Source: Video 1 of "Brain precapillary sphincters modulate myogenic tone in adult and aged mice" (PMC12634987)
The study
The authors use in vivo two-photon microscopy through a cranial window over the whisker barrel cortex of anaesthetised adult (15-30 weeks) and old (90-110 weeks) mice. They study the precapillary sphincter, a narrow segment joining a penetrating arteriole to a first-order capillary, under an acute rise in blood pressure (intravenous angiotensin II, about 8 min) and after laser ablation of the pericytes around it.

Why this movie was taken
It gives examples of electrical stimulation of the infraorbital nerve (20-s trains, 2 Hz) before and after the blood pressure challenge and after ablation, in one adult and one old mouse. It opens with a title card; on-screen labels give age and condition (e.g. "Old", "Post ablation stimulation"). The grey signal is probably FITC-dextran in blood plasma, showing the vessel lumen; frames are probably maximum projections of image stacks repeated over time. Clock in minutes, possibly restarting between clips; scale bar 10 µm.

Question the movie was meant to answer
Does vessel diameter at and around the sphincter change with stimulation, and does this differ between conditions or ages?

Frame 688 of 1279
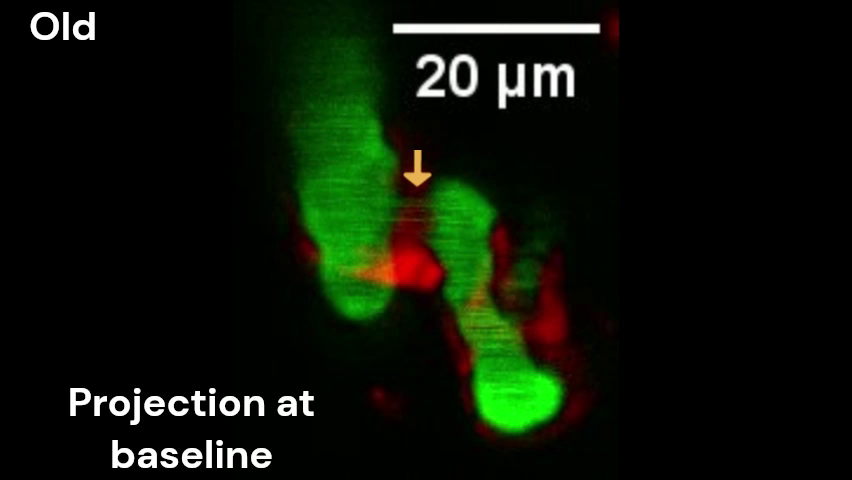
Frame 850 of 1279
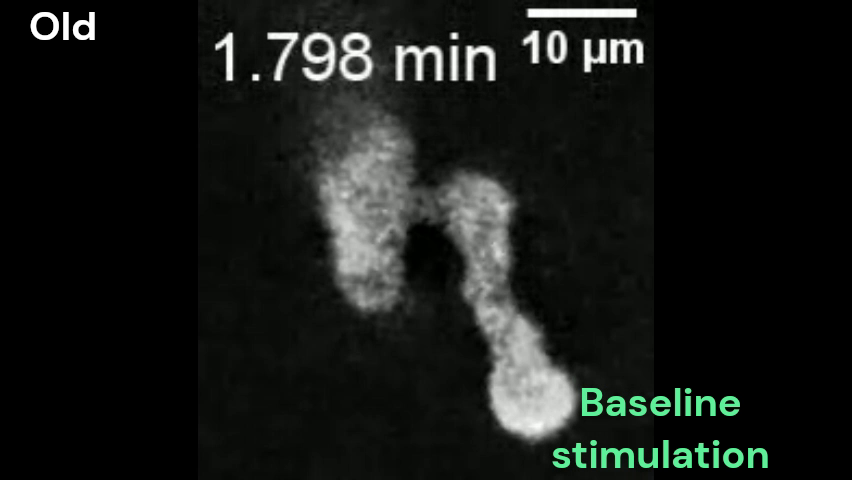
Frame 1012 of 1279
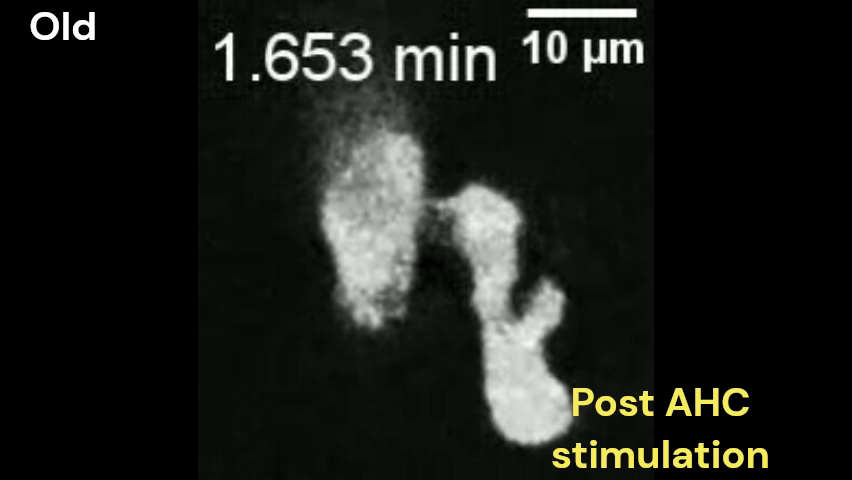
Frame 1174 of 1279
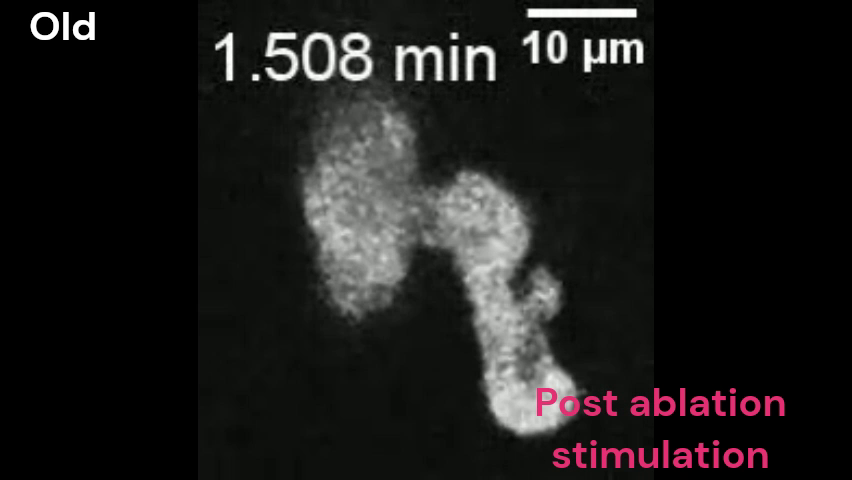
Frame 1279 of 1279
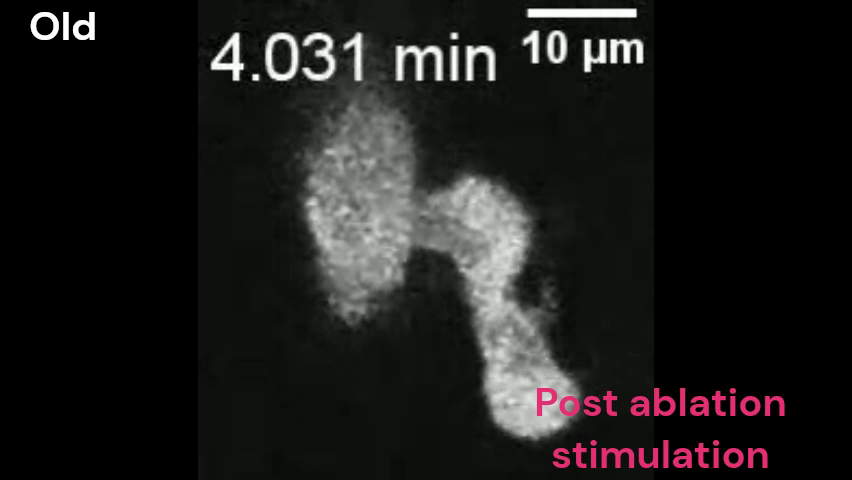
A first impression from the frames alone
Ablation opens neck and bulb but leaves a second narrow segment just above the fork. Seen: after ablation the neck widens to about 5 µm and the bulb becomes a rounded 7-8 µm swelling, while the capillary just below it stays near 4 µm. A waist is obvious at 1.363 min (frame 1169). The baseline projection shows marker overlapping the lumen near this segment, suggesting that a separate mural-cell process crosses it. Inference: removing one contractile cell may hand the role of narrowest point to the next one downstream, so the inlet would lose its first resistor but keep a second. The segment gained about 0.5 µm, so the evidence is for failure to open, not new constriction. Depth change or a structural narrowing could also explain it.

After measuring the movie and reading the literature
Second narrow point survives when brain sphincter opens
In one old mouse, lasering the cell that squeezes the entrance of a brain capillary opened that entrance, but a second narrow spot about 8 micrometres further down, already there before, stayed almost as tight and became the narrowest point.

What cannot be shown comes first. This vessel has no mural-marker image after ablation, and neither flow nor a vasodilator was tested at the second waist. The geometry is seen; its cause and effect on flow are inferred.

The old mouse's capillary leaves its arteriole through a short neck, swells into a bulb, runs down, and forks. After sphincter ablation the neck grew from 3.7 to 5.5 µm and the lumen below the bulb from 4.5 to 6.7 µm (clip-mean or frame-mean widths). The waist about 8 µm along the path went only from about 3.4 to 3.8 µm. It was there at the same place in all three clips. Before ablation the neck was the wider of the two in 44-47% of frames; afterwards in 98%. So the narrowest point shifted because the neck opened, not because the waist tightened. The waist width does not follow the flickering side branch.

Is it held by mural cells? For: in the baseline projection a dsRed band peaks within 0.5 µm of the narrowest point. In the post-AHC clip, stimulation widened the waist from 3.24 to 4.32 µm, more than any of 37 resting windows at three thresholds, which argues against a rigid stenosis at that stage. Against: this is 1 of 3 clips. The baseline response was not significant and reversed at a high threshold; the post-ablation response was small and threshold-dependent. Passive wall structure, which limits dilation at sphincters (PMC6971292), is therefore a serious rival, and active tone after ablation is not shown.

Generality is narrow. In this movie 1 of 2 vessels shows it: the adult neck stays narrowest at 4.5 against about 7 µm downstream, and in 31 of 42 measurable frames. The 4 other movies cannot test it. Fig. 1c gives a further example by eye: a dsRed cell beside a narrow point below the bulb, still present after ablation. With one old and one adult vessel, nothing can be said about age.

The authors show that Fig. 1c vessel and place this vessel's first-order line at or near its waist, but do not discuss a second narrow point in the text read. They found no effect of ablation on red-cell velocity or flux; a second resistor could contribute, untested.

The nearest paper opened, PMC9547063, already shows local dilation where pericytes are removed and neighbours spared. What is left is one modest new case: two narrow points in series, one opened. A mural-marker stack after ablation, then relaxing or ablating the second cell while measuring flow, would decide it.

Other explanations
1. Passive or structural narrowing (matrix, fork geometry), about 30%. For: waist barely changes between clips; 2 of 3 clips show no robust stimulus response; structural elements limit dilation at sphincters (PMC6971292). Against: +33% in the post-AHC clip and a dsRed band at the waist.
2. Projection, depth or red-cell shadow artefact, about 5%. For: the side branch flickers and the waist looks sharper in some frames, e.g. 1168. Against: stable median profile in three clips and in the baseline projection; no correlation with branch brightness.
3. Distance-dependent laser damage, as a contributor (compatible with 1 or with the main reading). For: widening declines smoothly from bulb to waist. Not tested separately.
4. New constriction after ablation: rejected, the waist widened by about 0.4 µm.

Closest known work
Nearest: PMC9547063 (passages opened). Same: ablating pericytes dilates the uncovered capillary while neighbouring pericytes are unaffected. Differs: mainly capillary-zone pericytes, no sphincter-to-fork series. What is left as new: one old-mouse vessel in which sphincter ablation leaves a second, pre-existing waist as the narrowest point.
PMC6971292 (passages opened): sphincter, bulb and first-order anatomy; pressure drop per length rises below 4 µm; passive elements limit sphincter dilation. No sphincter ablation or second waist in the passages read.
PMC13345136 (preprint, passages opened): ensheathing pericytes at forks wrap individual branches and can contract projection by projection. Optogenetics, retina; no sphincter ablation in the passages read.
PMC9205398: search result only, pericyte ablation method.
Six searches found no report of a narrowest-point shift after sphincter ablation; not exhaustive.

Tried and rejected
- Horizontal-row widths replaced by perpendicular and minimum-search widths.
- First stimulus test gave a large post-ablation waist response (4.65 µm); the minimum search gave +8% and the sliding-window test made it threshold-dependent, so it is not claimed. Side-branch merging is a likely but unproved reason for the first value.
- Baseline stimulus response at the waist: not significant and reversed at the 65% threshold. The lumen below the bulb even fell 14% during baseline stimulation (p=0.005, n=4 frames), unexplained. The neck did not respond significantly in any clip, so the neck test has little power in single frames.
- Arteriole and bulb fits often fail after ablation because edges leave the window; no arteriole claim.
- Adult per-frame downstream minimum is noisy after ablation (42 measurable frames). Adult scale (93 px per 10 µm) was read from the displayed bar by eye; automatic detection printed nothing.

